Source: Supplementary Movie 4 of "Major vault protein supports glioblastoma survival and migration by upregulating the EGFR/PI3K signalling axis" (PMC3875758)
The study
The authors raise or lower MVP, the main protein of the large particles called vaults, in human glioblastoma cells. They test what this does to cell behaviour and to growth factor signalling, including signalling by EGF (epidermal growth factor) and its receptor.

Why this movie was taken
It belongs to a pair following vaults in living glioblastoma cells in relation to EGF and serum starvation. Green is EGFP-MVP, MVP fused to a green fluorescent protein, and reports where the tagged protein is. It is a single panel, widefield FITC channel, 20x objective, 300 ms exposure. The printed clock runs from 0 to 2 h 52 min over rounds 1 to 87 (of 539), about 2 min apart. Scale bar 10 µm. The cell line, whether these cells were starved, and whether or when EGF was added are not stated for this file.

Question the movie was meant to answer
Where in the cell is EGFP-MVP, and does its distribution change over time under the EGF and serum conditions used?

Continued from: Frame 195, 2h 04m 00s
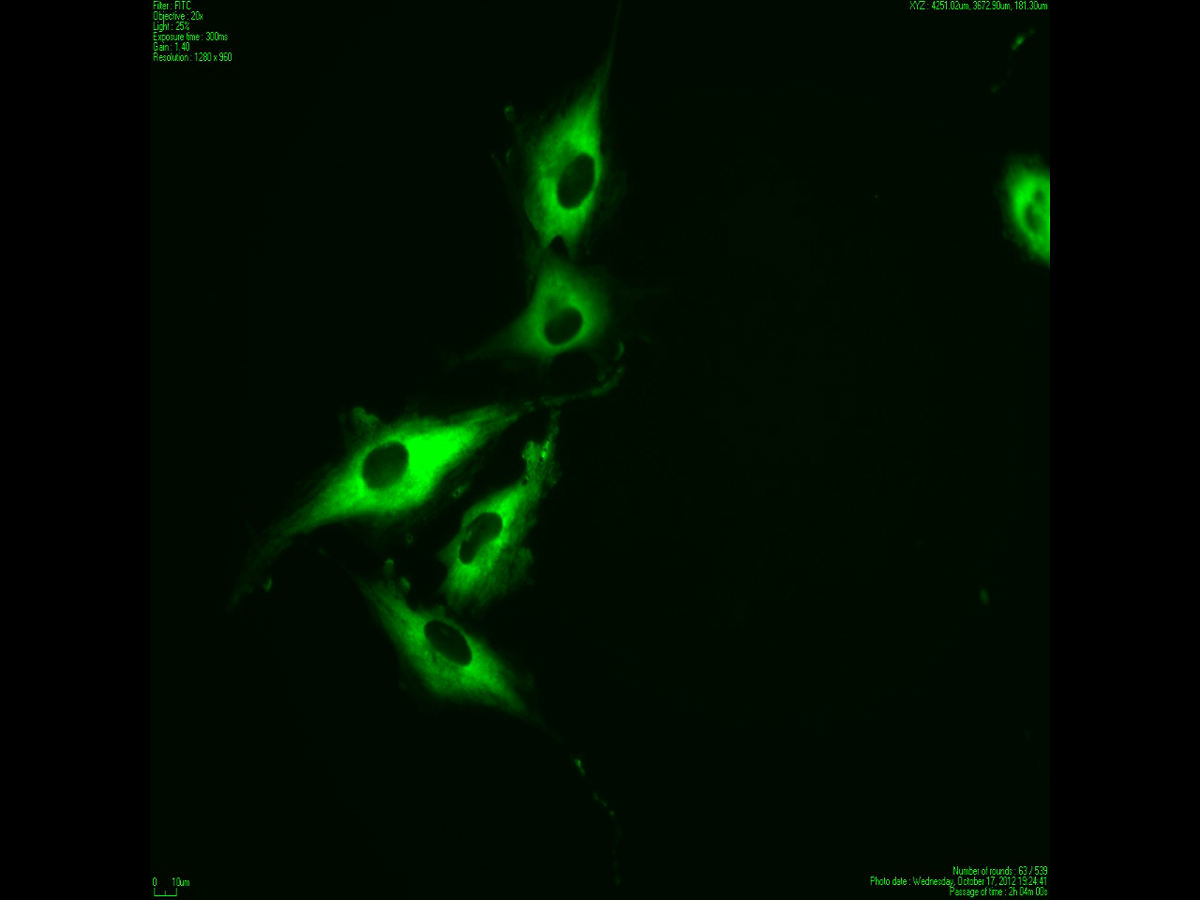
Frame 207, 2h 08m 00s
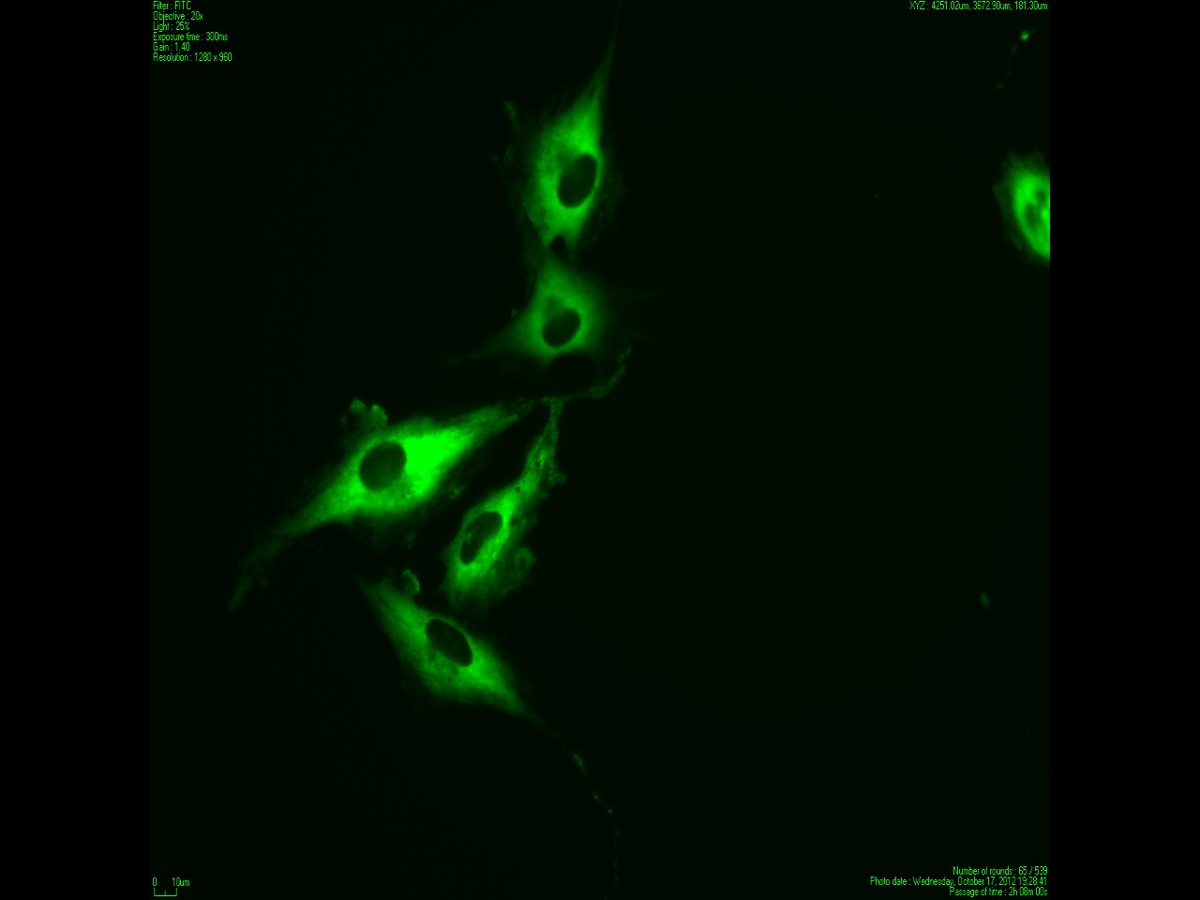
The upper cell of the pair has put its leading process back into forward extension, and the tip now overlaps or touches the large cell's process. Within 4 min the broad, spotted side ruffle collapses, the process becomes slimmer and more evenly filled with MVP, and its tip brightens about 3 µm further on. This weakens the contact-inhibition reading at 2 h 04 min, because the tip's dimming was only a pause; widefield cannot tell adhesion from crossing. Small dark holes remain in the process, either MVP-free vacuoles or gaps between folds. A rear flank lobe curls into a ring-like fold, so ruffling is not confined to the front.

The lower cell's two spots near its blunted end give way to one crescent, typical of a small lamella folding up. The large cell's flank lobe splits into two brighter knobs. Its long-lived ring dims but keeps its dark centre, and it has shifted along with the cell body. Lasting more than half an hour, it outlives the ruffles here, so it could be a sealed vesicle as well as a stable fold. The edge cell's margin turns spikier. The nuclei stay MVP-poor.

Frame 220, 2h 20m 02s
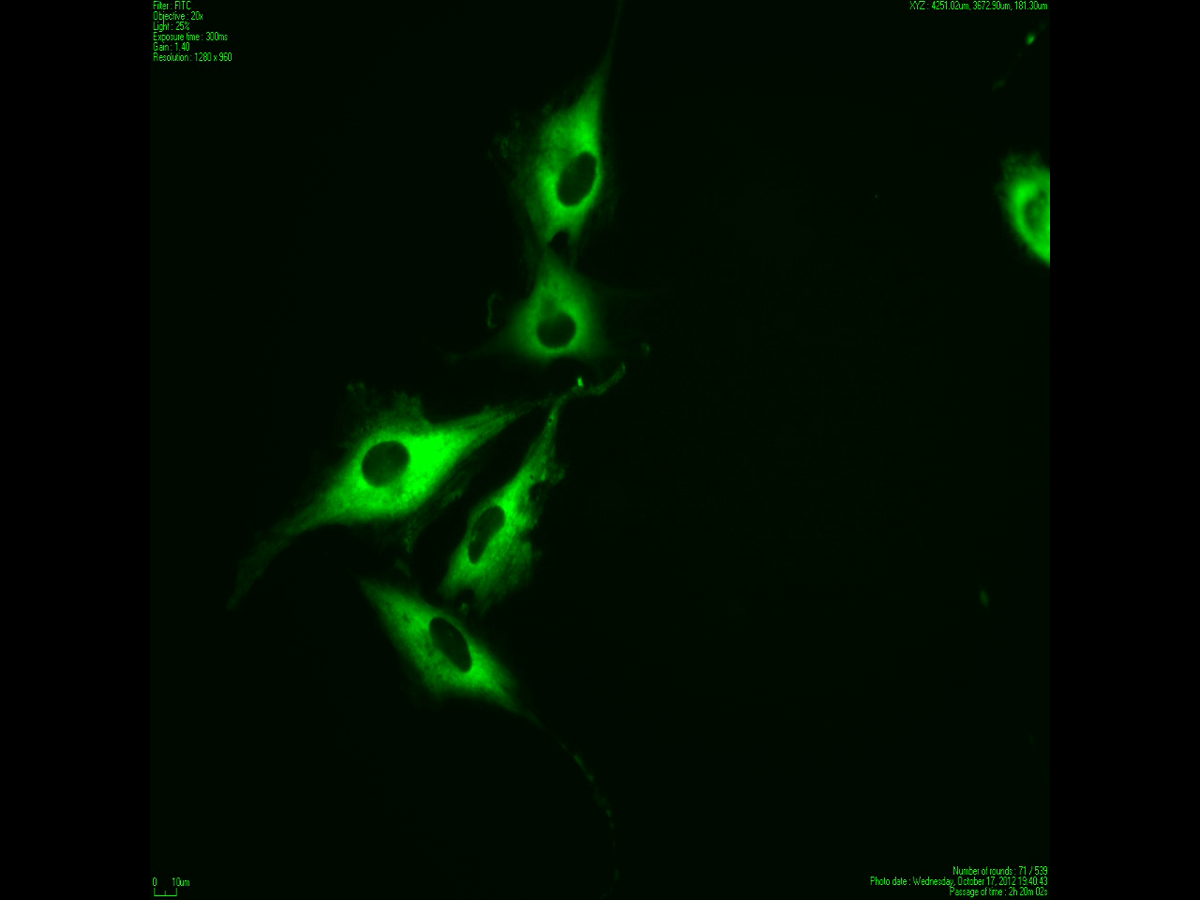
The upper cell of the pair keeps pushing its leading process, and meeting the large cell's process does not stop it. An MVP-bright spot appears at the crossing by 2 h 12 min, stretches into a short streak by 2 h 16 min, then sits about 8 µm further on. It is probably a tightly folded tip, though it could belong to the other process. A bright fold within the process vanishes by 2 h 16 min, the jagged rear flap flattens, and the nucleus follows by about 2-3 µm.

The large cell turns its flank knobs into a flat crest, then a broad lamella joined to the body by MVP-bearing cytoplasm, as if this protrusion were spreading rather than collapsing. The dim cell's small flank spot gives way to a thin crest about 10 µm further out, the likely edge of a lamella too thin to see. The lower cell loses its crescent by 2 h 12 min without an obvious replacement.

The nuclei stay MVP-poor, so the bright spots remain local and short-lived.

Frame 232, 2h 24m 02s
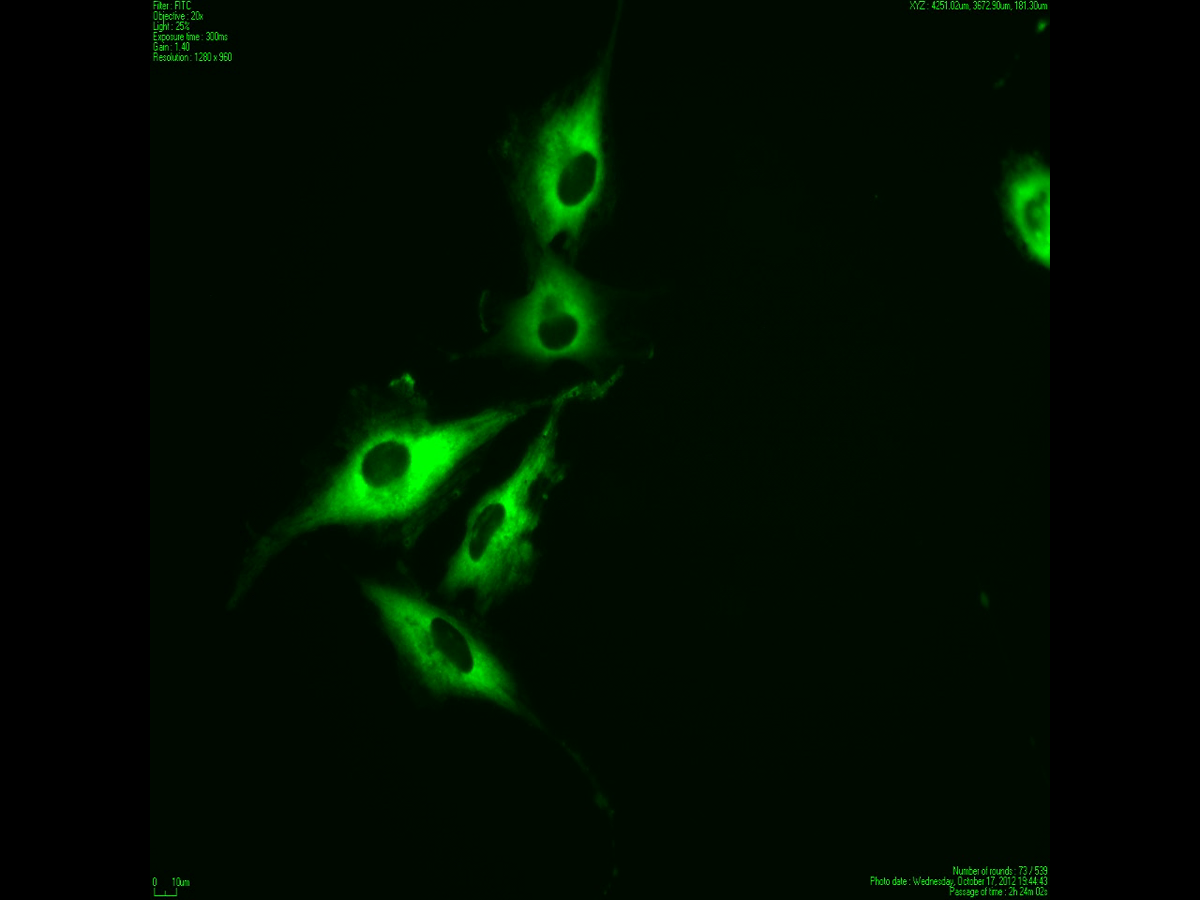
The large cell is folding up part of the edge of the lamella it had just spread. Within 4 min a bright, curled ruffle appears at the outer margin while much of the sheet behind it dims, as expected if a poorly anchored edge lifts and folds back.

The upper cell of the pair holds its body still: its nucleus shifts by less than 1 µm. Its leading process is still changing, however. The bright MVP spot gives way to a string of small dots along a thicker, MVP-filled band that now lies along the far part of the large cell's process, beyond the crossing. The loss of the spot fits a brief fold opening out, rather than a stable MVP deposit at the contact. The band suggests that the upper cell is spreading along its neighbour, although the large cell's own process may have thickened there. Its small rear projection near the lower cell also disappears.

The dim cell's crest moves about 3 µm outward as it straightens, so that probable lamella is still advancing. The lower cell's beaded tail smooths, leaving a main bulge and a fainter bead nearer its tip, probably redistributed cytoplasm. The nuclei remain MVP-poor.

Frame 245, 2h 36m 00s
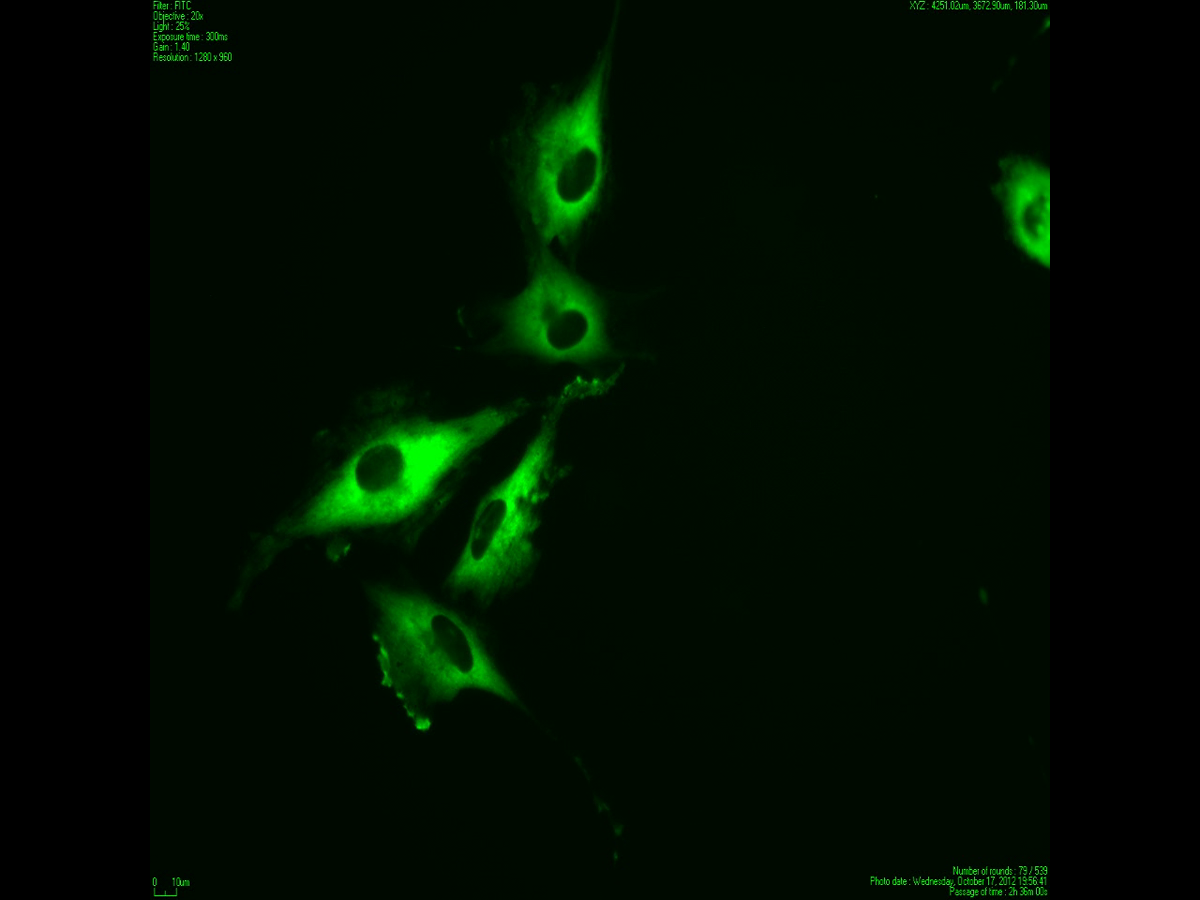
The lower cell of the pair is pushing out a broad new protrusion on its flank facing away from its neighbour. A small MVP-bright ruffle at 2 h 28 min becomes a long beaded crest by 2 h 32 min; by 2 h 36 min cytoplasm has spread toward it and the crest ends in a bright knob. Probably, actin extends a thin lamella whose edge folds up, with thicker cytoplasm following. The finest thread at the end of its tail fades from view at the same time.

The upper cell's body creeps forward by only 1-2 µm, but its leading process broadens and ruffles beyond the crossing, where MVP-bright folds now line much of the large cell's distal process. The cell therefore seems to be spreading along this neighbour rather than being stopped by it, though widefield cannot settle whose cytoplasm fills each part.

The large cell loses its curled ruffle but keeps a dim lamella, and raises a ring-like fold on its opposite flank. The dim cell's fading crest moves about 9 µm outward as its nucleus shifts about 3-4 µm away. The nuclei remain MVP-poor.

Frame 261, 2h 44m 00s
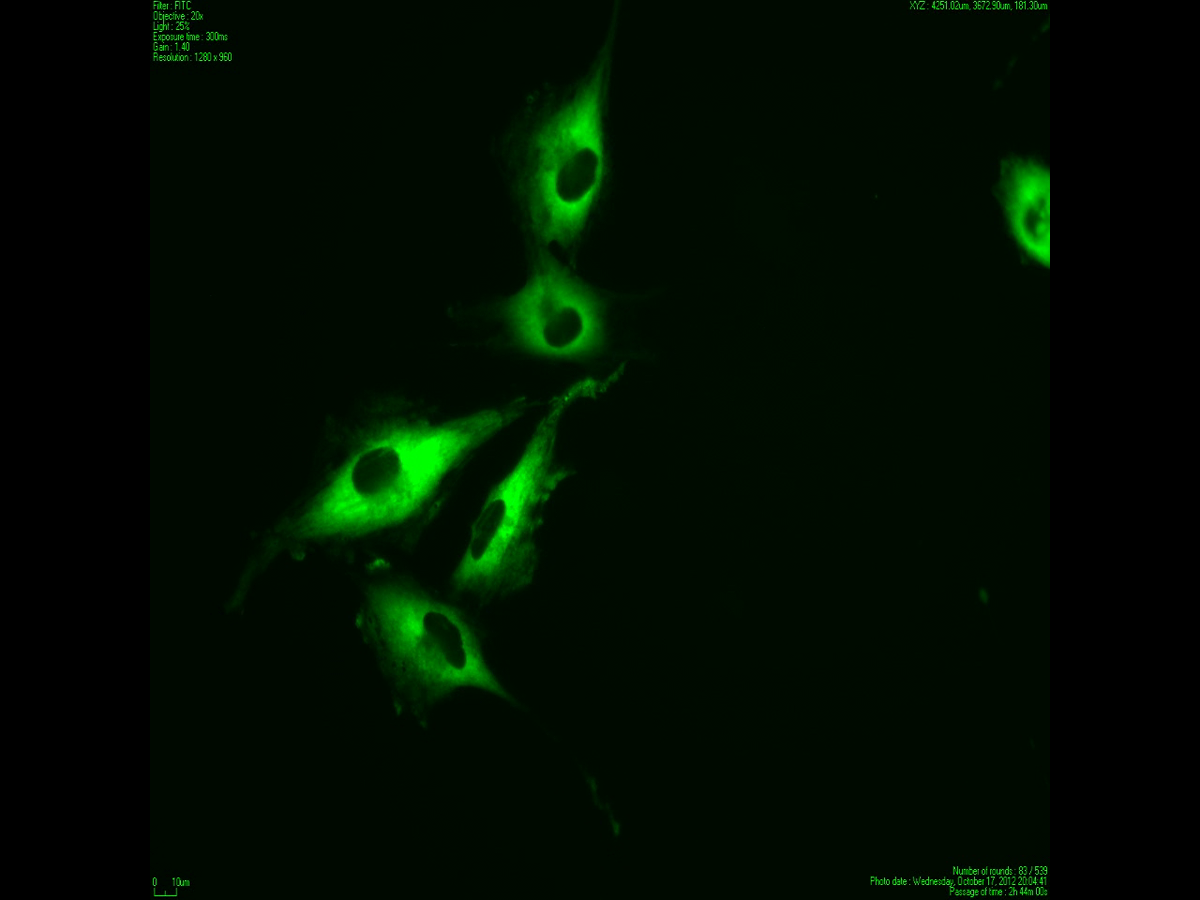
The lower cell of the pair is drawing its cytoplasm and nucleus after its new protrusion. By 2 h 40 min the beaded, MVP-bright crest has moved several micrometres further outward; by 2 h 44 min it collapses to a ragged fringe, but thick cytoplasm has filled much of the space behind it. Its nucleus shifts about 4 µm the same way and develops a wavy, indented edge facing MVP-rich cytoplasm, though slightly sharper focus may exaggerate the contour. At the rear, the tail's last bead draws in and then merges with the next one or disappears, leaving the visible tip about 8 µm nearer the body, as expected if the rear retracts while the front advances.

The upper cell's folds beyond the crossing open out into a smoother, continuous band of MVP-filled process with little further advance, and its nucleus hardly moves. The large cell loses its ring-like fold by 2 h 40 min, and a new fold appears between it and the lower cell; its owner is unclear. The dim cell loses its distal crest, leaving fine lateral projections, probably retraction fibres. MVP remains cytoplasmic.

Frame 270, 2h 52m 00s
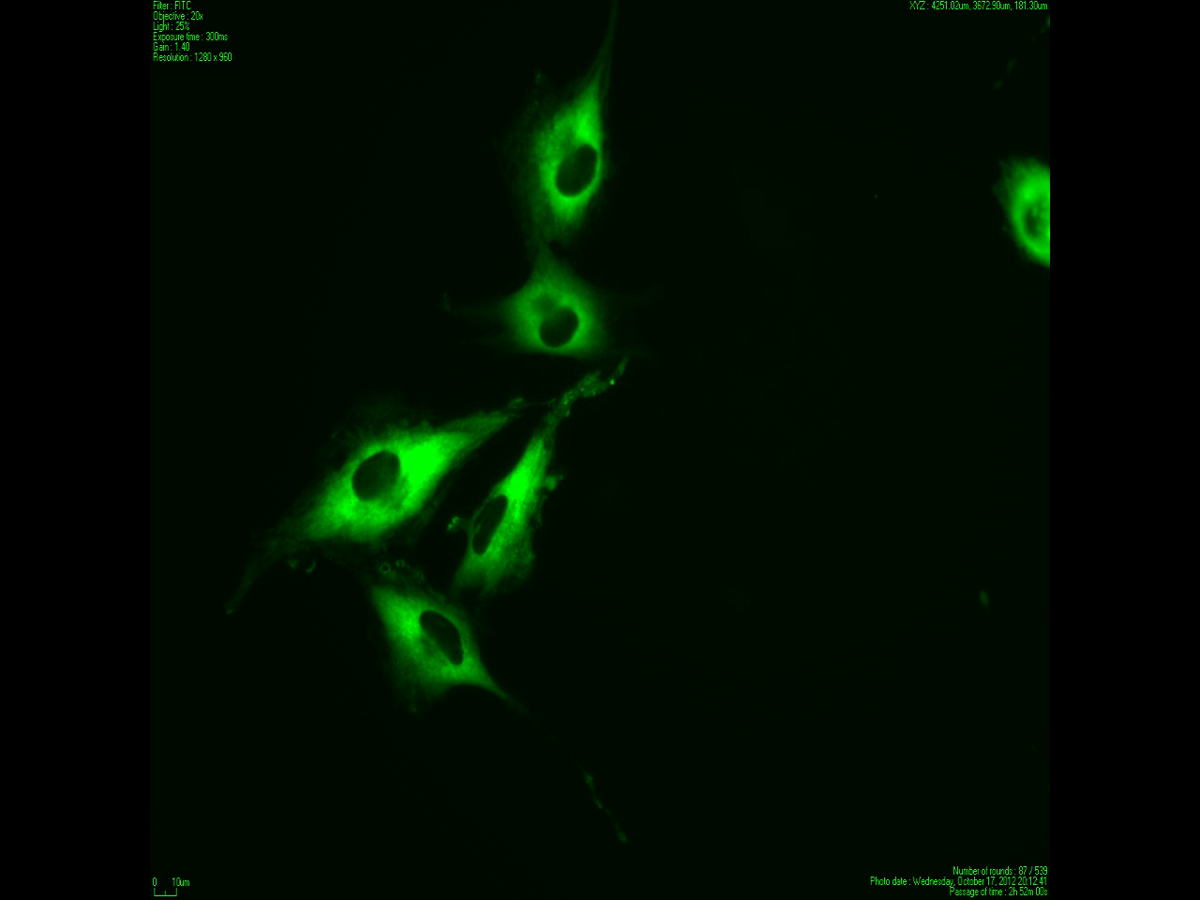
The lower cell of the pair has given up its broad protrusion. By 2 h 48 min its ragged flank fringe is largely gone and the margin has pulled in, leaving a straighter edge and a sharp upper corner by 2 h 52 min, probably through failed adhesion and contraction. Its tail shows again a few micrometres further out, so the earlier rear retraction has paused or its thin end has refilled with cytoplasm.

Between this cell and the large cell, the fold shifts and condenses into an MVP-bright knob by 2 h 48 min, then gives way to small rings. These resemble macropinocytic cups, but internalisation is not seen.

The upper cell's leading process ends in a broad flap beyond the crossing, with a new bright spot further along the large cell's process, while the body barely moves and a small bump beside its nucleus grows into a knobbed fold. The dim cell's lateral projection gains a curled tip, suggesting active protrusion rather than a passive retraction fibre.

Across nearly three hours, MVP stays cytoplasmic, with transient enrichment at folding margins. Without a documented EGF addition, an EGF effect cannot be judged.

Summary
EGFP-MVP behaves as a cytoplasmic protein carried along by cells that constantly reshape themselves. It fills the cell bodies, is largely excluded from nuclei, and brightens briefly where thin margins fold. Actin assembly and myosin contraction probably drive this, but neither is labelled.

Folds are present from the first image, and by 32 min nearly every cell is ruffling; most ruffles form and collapse within minutes. The upper cell of the pair ruffles mainly at its flank (32-56 min), then moves its activity to one corner (1 h 04 min). It retracts its rear around 1 h 40 min and draws its nucleus after the leading process, about 23 µm in all. After the process meets the large cell's process (2 h 08 min), the body slows sharply, but an MVP-filled, ruffling band spreads along that neighbour beyond the crossing. The lower cell switches flanks repeatedly and abandons each protrusion, the last by 2 h 52 min. The dim cell migrates from the start; its nucleus travels about 37 µm, nearly all before 2 h 08 min. Distances allow for the movie's apparent horizontal squeeze of about a quarter.

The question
The movie answers where MVP is fairly clearly: in the cytoplasm, at 0 h, 0 h 48 min, 1 h 32 min, 2 h 08 min and 2 h 52 min alike. Its distribution changes only locally, as at the knobbed leading tip at 1 h 32 min or the flank lobes at 2 h 08 min, and these bright spots fade. Signal within the large cell's nuclear outline about doubles by 1 h 20 min and later partly falls, while the uppermost cell's falls early. The nuclei do not change together, so cell thickness above or below them is a likelier cause than import or export.

The movie does not answer whether EGF or serum matters, because no addition time, starvation state or control is given. In other cells, EGF was reported to move MVP from nucleus to cytosol (PMC7916137); here nuclei are MVP-poor from the first image, which leaves little such movement to see. A companion movie running on the same clock also shows cytoplasmic MVP and ruffling, but its condition is equally unstated. Overall the answer is partial. Vault assembly and small-scale clustering are beyond this resolution, and the movie holds only every second round of the first 87 of 539, 4 min apart.

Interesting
1. MVP outlines rings with dark centres. Most are brief, but one beside the large cell lasts from 1 h 32 min to at least 2 h 12 min and moves with the cell. It could be a macropinosome or another MVP-free vesicle, or a stable looped fold. I am sure of its persistence, but not of uptake or active MVP recruitment. Imaging fluorescent dextran with a free cytoplasmic red protein would test both.

2. The dim cell keeps a rounded, MVP-poor zone beside its nucleus from about 0 h 08 min to 2 h 52 min as the cell moves. It could be a Golgi or centrosomal region that excludes vaults, or a vacuole. I am fairly sure that it persists, but unsure of its identity. Golgi, centrosome and lysosome markers with confocal imaging would tell.

3. The upper cell's nucleus changes from two-lobed (0 h 48 min) to elongated along the migration axis (2 h 08 min, 2 h 52 min). Cytoskeletal forces may be deforming it, though rotation contributes to the apparent shape. I am moderately confident. Three-dimensional imaging with a nuclear marker, with and without myosin inhibition, would test this.

